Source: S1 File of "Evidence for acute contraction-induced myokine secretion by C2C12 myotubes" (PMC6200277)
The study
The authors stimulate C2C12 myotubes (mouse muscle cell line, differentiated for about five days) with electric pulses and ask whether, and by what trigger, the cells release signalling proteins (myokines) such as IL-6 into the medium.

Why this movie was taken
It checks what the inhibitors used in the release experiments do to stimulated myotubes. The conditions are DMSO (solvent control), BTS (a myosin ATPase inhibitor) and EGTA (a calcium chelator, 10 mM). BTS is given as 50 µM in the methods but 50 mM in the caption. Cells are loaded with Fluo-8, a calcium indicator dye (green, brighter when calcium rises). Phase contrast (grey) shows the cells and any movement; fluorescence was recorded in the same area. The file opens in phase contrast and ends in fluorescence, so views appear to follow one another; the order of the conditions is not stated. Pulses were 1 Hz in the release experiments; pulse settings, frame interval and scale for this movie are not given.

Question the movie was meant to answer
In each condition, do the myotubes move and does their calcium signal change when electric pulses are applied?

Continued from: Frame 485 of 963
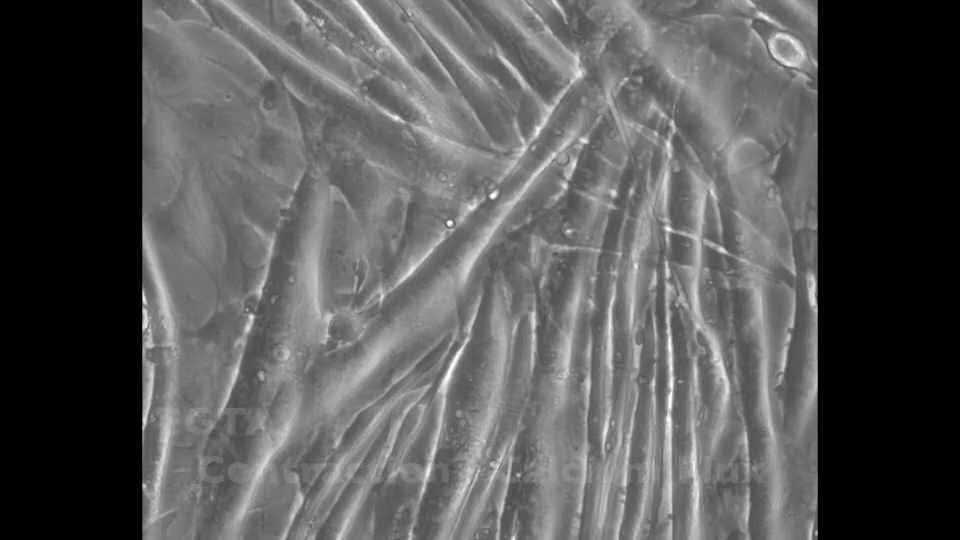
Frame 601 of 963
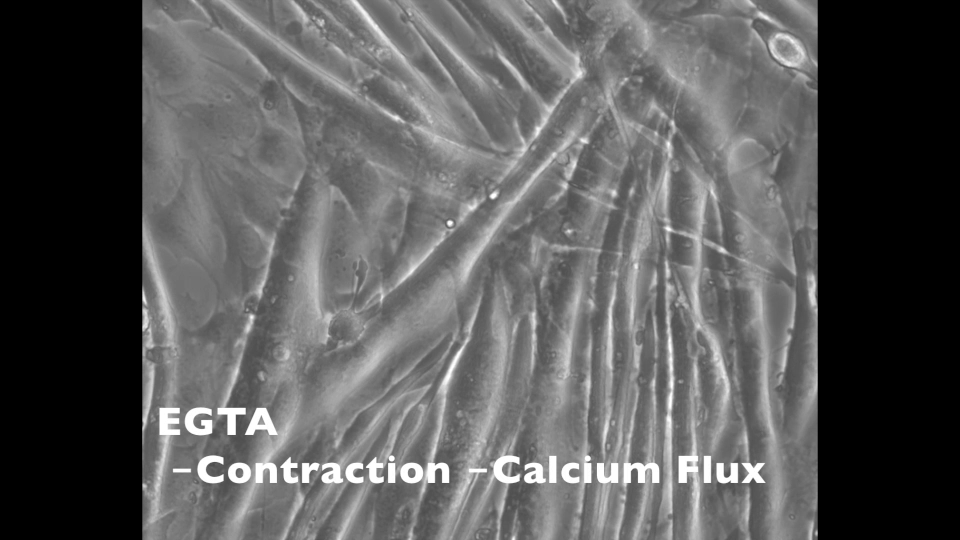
The EGTA-treated myotubes stay at rest length and attached, and the label now gives the authors' verdict: neither contraction nor calcium flux. The broad diagonal myotube, the bundles meeting it, the thin strands and the rounded cell with its processes all keep their positions and outlines. Over a stretch that would hold more than three of the solvent control's twitches, no rhythmic movement appears, and any shift is less than a tenth of a control twitch. The 10 mM chelator also causes no visible retraction or loss of cell–cell contact here, which weakens my concern about loosened cadherins, at least over this stretch.

If flux is indeed lost, EGTA acts earlier in the chain than BTS. That is not obvious for skeletal-type release, which needs little calcium entry per beat. Probable reasons are voltage sensors that inactivate without external calcium, altered sodium-channel excitability, or stores that run down without refilling; young myotubes may also rely more on entry.

Stillness supports the no-contraction verdict, since the solvent controls twitched visibly. It does not say whether calcium or myosin failed, or whether pulses were delivered, and only Fluo-8 can test the calcium verdict.

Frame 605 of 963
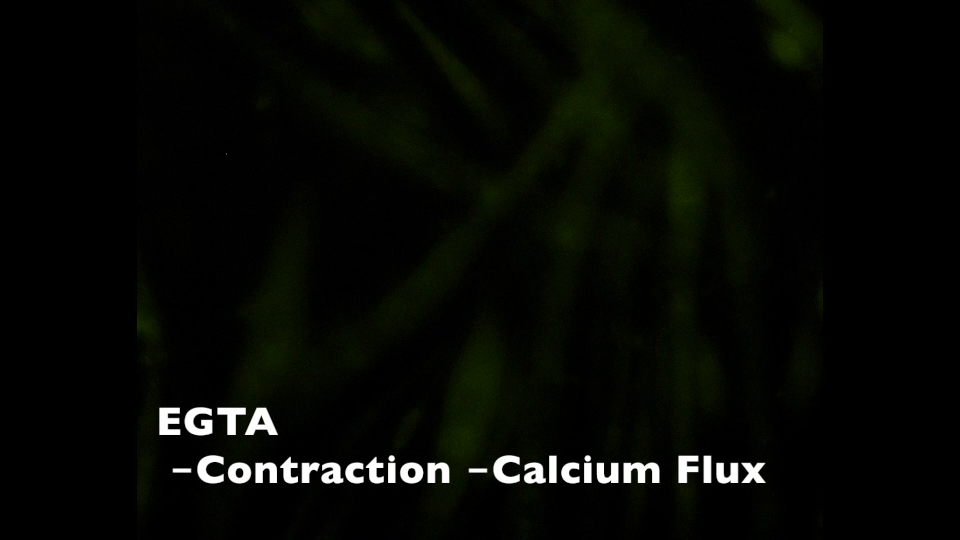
The EGTA-treated myotubes appear to hold cytosolic calcium low, now that the view reports Fluo-8. The broad diagonal myotube and the bundles meeting it are faint but traceable along much of their length, so they contain some dye and their darkness is not simply empty, leaky cells. EGTA itself does not readily cross membranes, so any fall inside would be indirect, probably through lost calcium entry or gradual store depletion.

The signal looks weaker than the peaks in the solvent control and BTS, but different cells, dye loading or exposure could explain that, and those myotubes also dimmed between transients. The rounded cell at the upper right is among the brightest, perhaps because it is thicker or holds more calcium, while the flat, probably unfused cells stay almost dark.

Only a few frames have passed since the change of view, far fewer than the roughly 30 between earlier rises. The no-flux verdict is therefore plausible but still untested here.

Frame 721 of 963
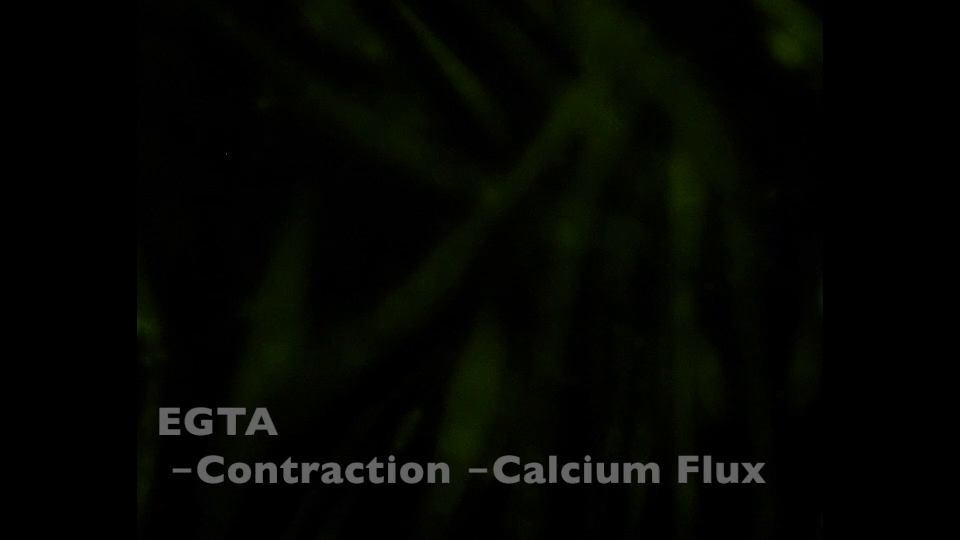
The EGTA-treated myotubes keep cytosolic calcium low and flat, with no sign of the shared transients seen in the solvent control and under BTS. Fluo-8 stays faint in the broad diagonal myotube, the bundles meeting it and the bright rounded cell, changing only by a slow loss of a few percent. This stretch spans almost four of the earlier 30-frame cycles, so a similar rhythm should have shown itself, and fluctuations in the brighter fibres stay within about 2%, against rises of 40% or more in the control's responding fibres. This supports the no-flux verdict I called untested.

Because the signal does not climb, the cells show no calcium overload, and so small a downward drift is probably bleaching rather than marked dye loss. The block was already established when this view opened, so whether excitation failed, voltage sensors inactivated or stores ran down cannot be told. Pulses are unmarked and this field has no calcium-restored control, so undelivered pulses or unresponsive myotubes remain possible.

If pulses were delivered, EGTA removes the calcium signal upstream, whereas BTS spares it.

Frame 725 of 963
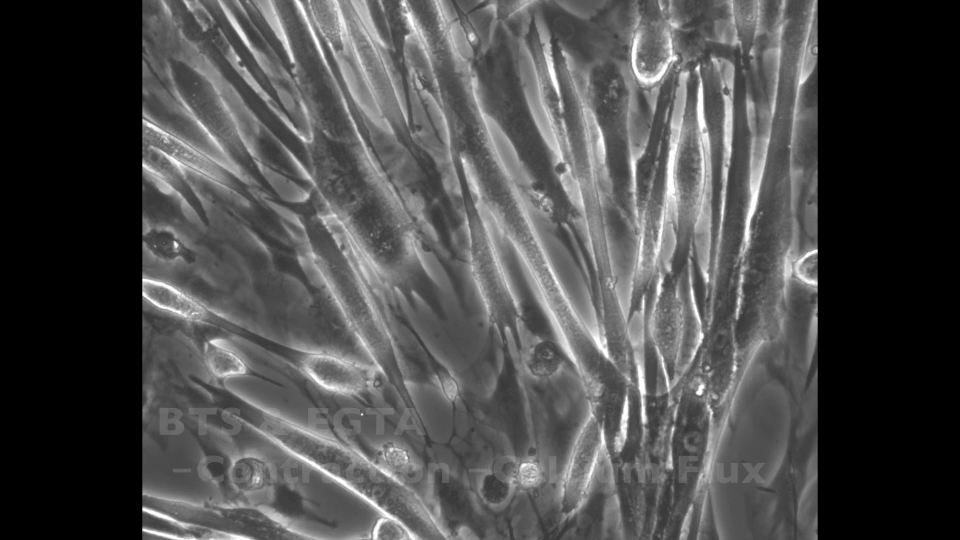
The EGTA-treated myotubes keep Fluo-8 low to the end of their sequence, with no late transient. The movie then cuts to a new field under a faint label reading BTS & EGTA, with contraction and calcium flux both marked absent, a combined condition the background does not list.

The two blocks act in series. If EGTA already prevents the calcium rise, troponin should keep actin's binding sites covered and blocking myosin should add little. The combination therefore probably serves to check whether BTS has effects of its own on myokine release once calcium signalling is lost.

These myotubes are well fused and mostly spread, with several converging into a tight bundle. Some end in frayed, finger-like tips, and rounded, granular cells lie among them. That could reflect adhesions weakened by chelation, but also normal growing tips and debris of differentiation, and no earlier view of this field exists for comparison. These first frames cannot test twitching, and phase contrast does not report calcium.

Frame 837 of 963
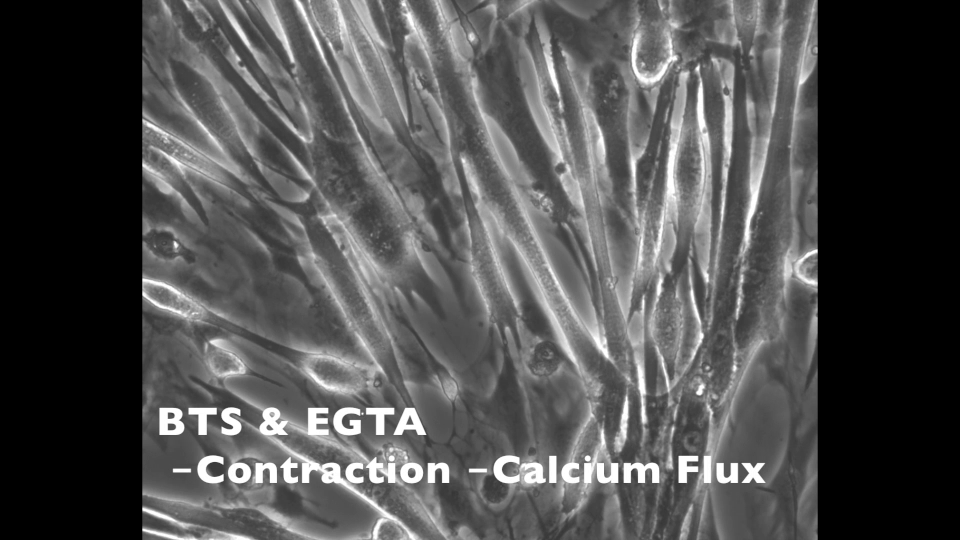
The myotubes treated with both BTS and EGTA stay at rest length and attached, with no visible shortening, recoil or retraction. The converging bundle, the spindle-shaped cell with its long process and the frayed, finger-like tips keep their positions and outlines. The stretch would hold more than three of the solvent control's twitches, and no rhythmic shift even a tenth as large appears. This fits a double block, in which EGTA removes the calcium signal and BTS would hold myosin weakly bound even if some calcium rose. Stillness cannot show which block is responsible, or whether pulses were delivered.

The frayed tips neither pull back nor extend, so my suggestion of weakened adhesions gains no support from ongoing detachment. However, the stretch may last only seconds, too short for slow retraction or growth, and any loss before recording would go unseen. The rounded, granular cells also persist unchanged. The no-flux verdict for the combination still awaits Fluo-8.

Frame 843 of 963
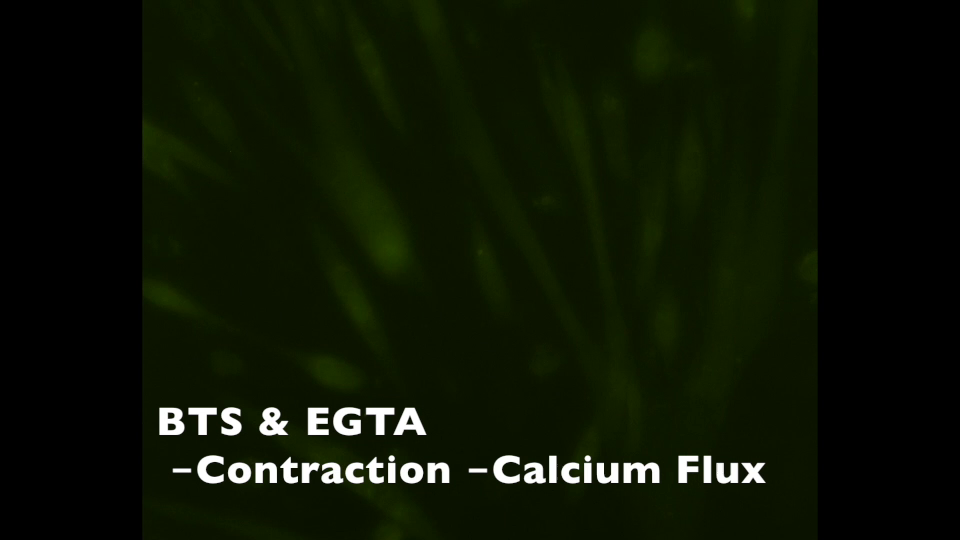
The myotubes treated with both BTS and EGTA appear to hold cytosolic calcium low as the view switches to Fluo-8. The signal is faint but follows the cells: the blunt, thick end of one broad myotube, the spindle-shaped cell and the swollen middles of several slender myotubes are brightest, while the tight bundle and the thin, frayed tips are barely visible. Thick regions, probably around nuclei, hold more dye in the light path, so this pattern need not mean local calcium release.

Because the cells still retain dye, gross membrane leakage is unlikely to explain the darkness. Low calcium fits EGTA acting upstream of myosin, with BTS neither expected to add to that loss nor to restore the signal. However, this is the first fluorescence view here, and the DMSO and BTS myotubes were also dim between transients. It shows a level, not a missing response, so the no-flux verdict needs a stretch longer than the earlier 30-frame cycle.

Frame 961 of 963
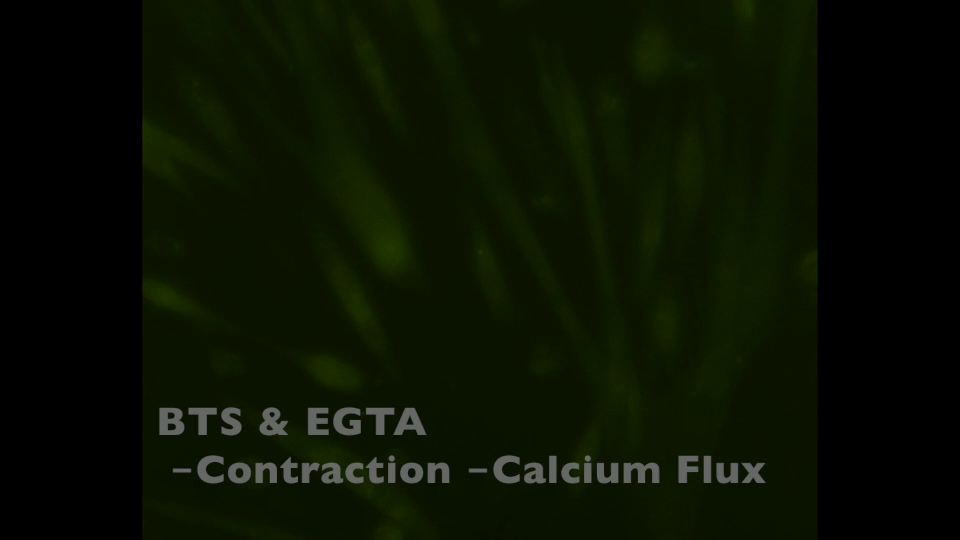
The myotubes treated with both BTS and EGTA keep cytosolic calcium low and flat to the end of the movie. Fluo-8 stays faint in the blunt-ended broad myotube, the spindle-shaped cell and the slender myotubes, losing only a few percent slowly, probably by bleaching. The stretch spans almost four of the earlier 30-frame cycles, so rises like those under DMSO or BTS should have shown, although a very small one could be missed. This supports the no-flux verdict that one frame could not test, and BTS does not visibly restore the calcium signal. The baseline and borders give no sign of overload, marked dye loss or detachment.

Across the movie, the solvent control both twitches and cycles calcium, BTS myotubes cycle calcium without moving, and myotubes in EGTA, alone or with BTS, do neither. That fits EGTA acting upstream and BTS downstream of calcium. The weak link is now the stimulus: unmarked pulses leave excitation failure and undelivered stimulation open in the EGTA fields. The movie does not measure IL-6 release.

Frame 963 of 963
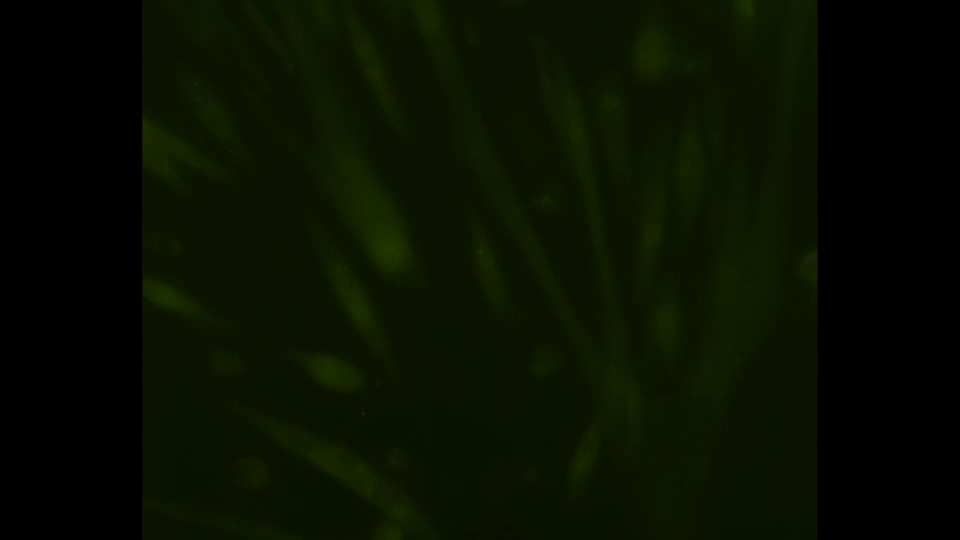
The myotubes treated with both BTS and EGTA do not visibly change in these last two frames: Fluo-8 stays low in the blunt-ended myotube and the spindle-shaped cell, and both hold their positions. Cytosolic calcium therefore probably remains at its low baseline, although so short an interval adds almost nothing to the longer flat stretch before it.

With the label gone, a tapered myotube below the spindle-shaped cell is fully exposed, with a few rounded cells beside it. It is dim but clearly traceable and carries faint round profiles, probably nuclei, so it is a fused cell that still holds dye rather than an empty, leaky remnant. Its calcium history was partly hidden by the label, so it cannot count as another fully observed non-responder. The conclusion stands: twitches are seen only in the solvent control, calcium transients continue under BTS, and neither is seen with EGTA. How these states relate to myokine release remains untested by these frames.

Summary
In skeletal myotubes generally, depolarisation opens ryanodine receptors through voltage sensors, released calcium lets myosin pull on actin, and SERCA returns calcium to the store. The solvent-control myotubes (DMSO, frames 1 to about 243) show the whole chain. In phase contrast they twitch four times, about 32 frames apart (near 10, 42, 72 and 106), and relax within about 12 frames. Fluo-8 then rises together in largely the same myotubes at about 153, 183 and 213. BTS-treated myotubes (about 243–485) stay still in phase contrast yet keep cycling calcium, with shared rises at about 393, 423 and 455. Release and reuptake therefore continue while myosin is, by its known action, inhibited. With EGTA (about 485–725) or BTS plus EGTA (about 725–963), the cells stay still and Fluo-8 stays low and flat through 605–721 and 843–961, almost four earlier cycles each. EGTA probably acts upstream, through lost excitability, voltage-sensor inactivation or store depletion. Myotubes stay attached throughout.

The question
The movie largely answers this. Under DMSO the myotubes move and their calcium changes; under BTS calcium changes without movement; with EGTA, alone or combined, neither is seen. These observations agree with the on-screen labels. Movement in the three inhibitor fields (257–361, 499–603, 741–841) is less than a tenth of a control twitch by the same comparison.

Three limits remain. Pulses are unmarked, so the shared 30- to 32-frame timing suggests pacing without proving it. Failed stimulation or unresponsive cells remain possible in the EGTA fields. Movement and calcium were recorded one after the other, in one field per condition. IL-6 release is not measured.

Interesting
1. Neighbouring cells respond differently, and calcium predicts movement. Under DMSO, the broad central, upper-edge and lower myotubes both twitch (1–119) and cycle calcium (121–239), while the upper-left spindle cell hardly moves and its Fluo-8 stays steady. It may be unfused or lack mature release machinery. I am confident of the match, not of the cause. Calcium recording followed by staining for myosin heavy chain, ryanodine receptor and voltage sensor in the same cells, plus caffeine to test the store, would help.

2. Calcium clears at different speeds in different myotubes under BTS (393–485). The tapered myotube at the right edge dims more slowly than the broad upper and central ones, although they rise on the same beat. Fewer SERCA pumps, more buffering or more dye could explain this; I am confident of the difference, not the cause. Faster imaging with a low-affinity dye, then SERCA staining or partial SERCA block, would decide.

3. Probable nuclei stay bright for a few frames as cytosolic calcium falls under BTS (393–485), in each transient. Slower nuclear clearance could affect calcium-dependent transcription, but dye behaviour may explain it. I am fairly confident of the lag, less so of its meaning. Nuclear- and cytosol-targeted calcium sensors, imaged confocally with and without BTS, would test this.

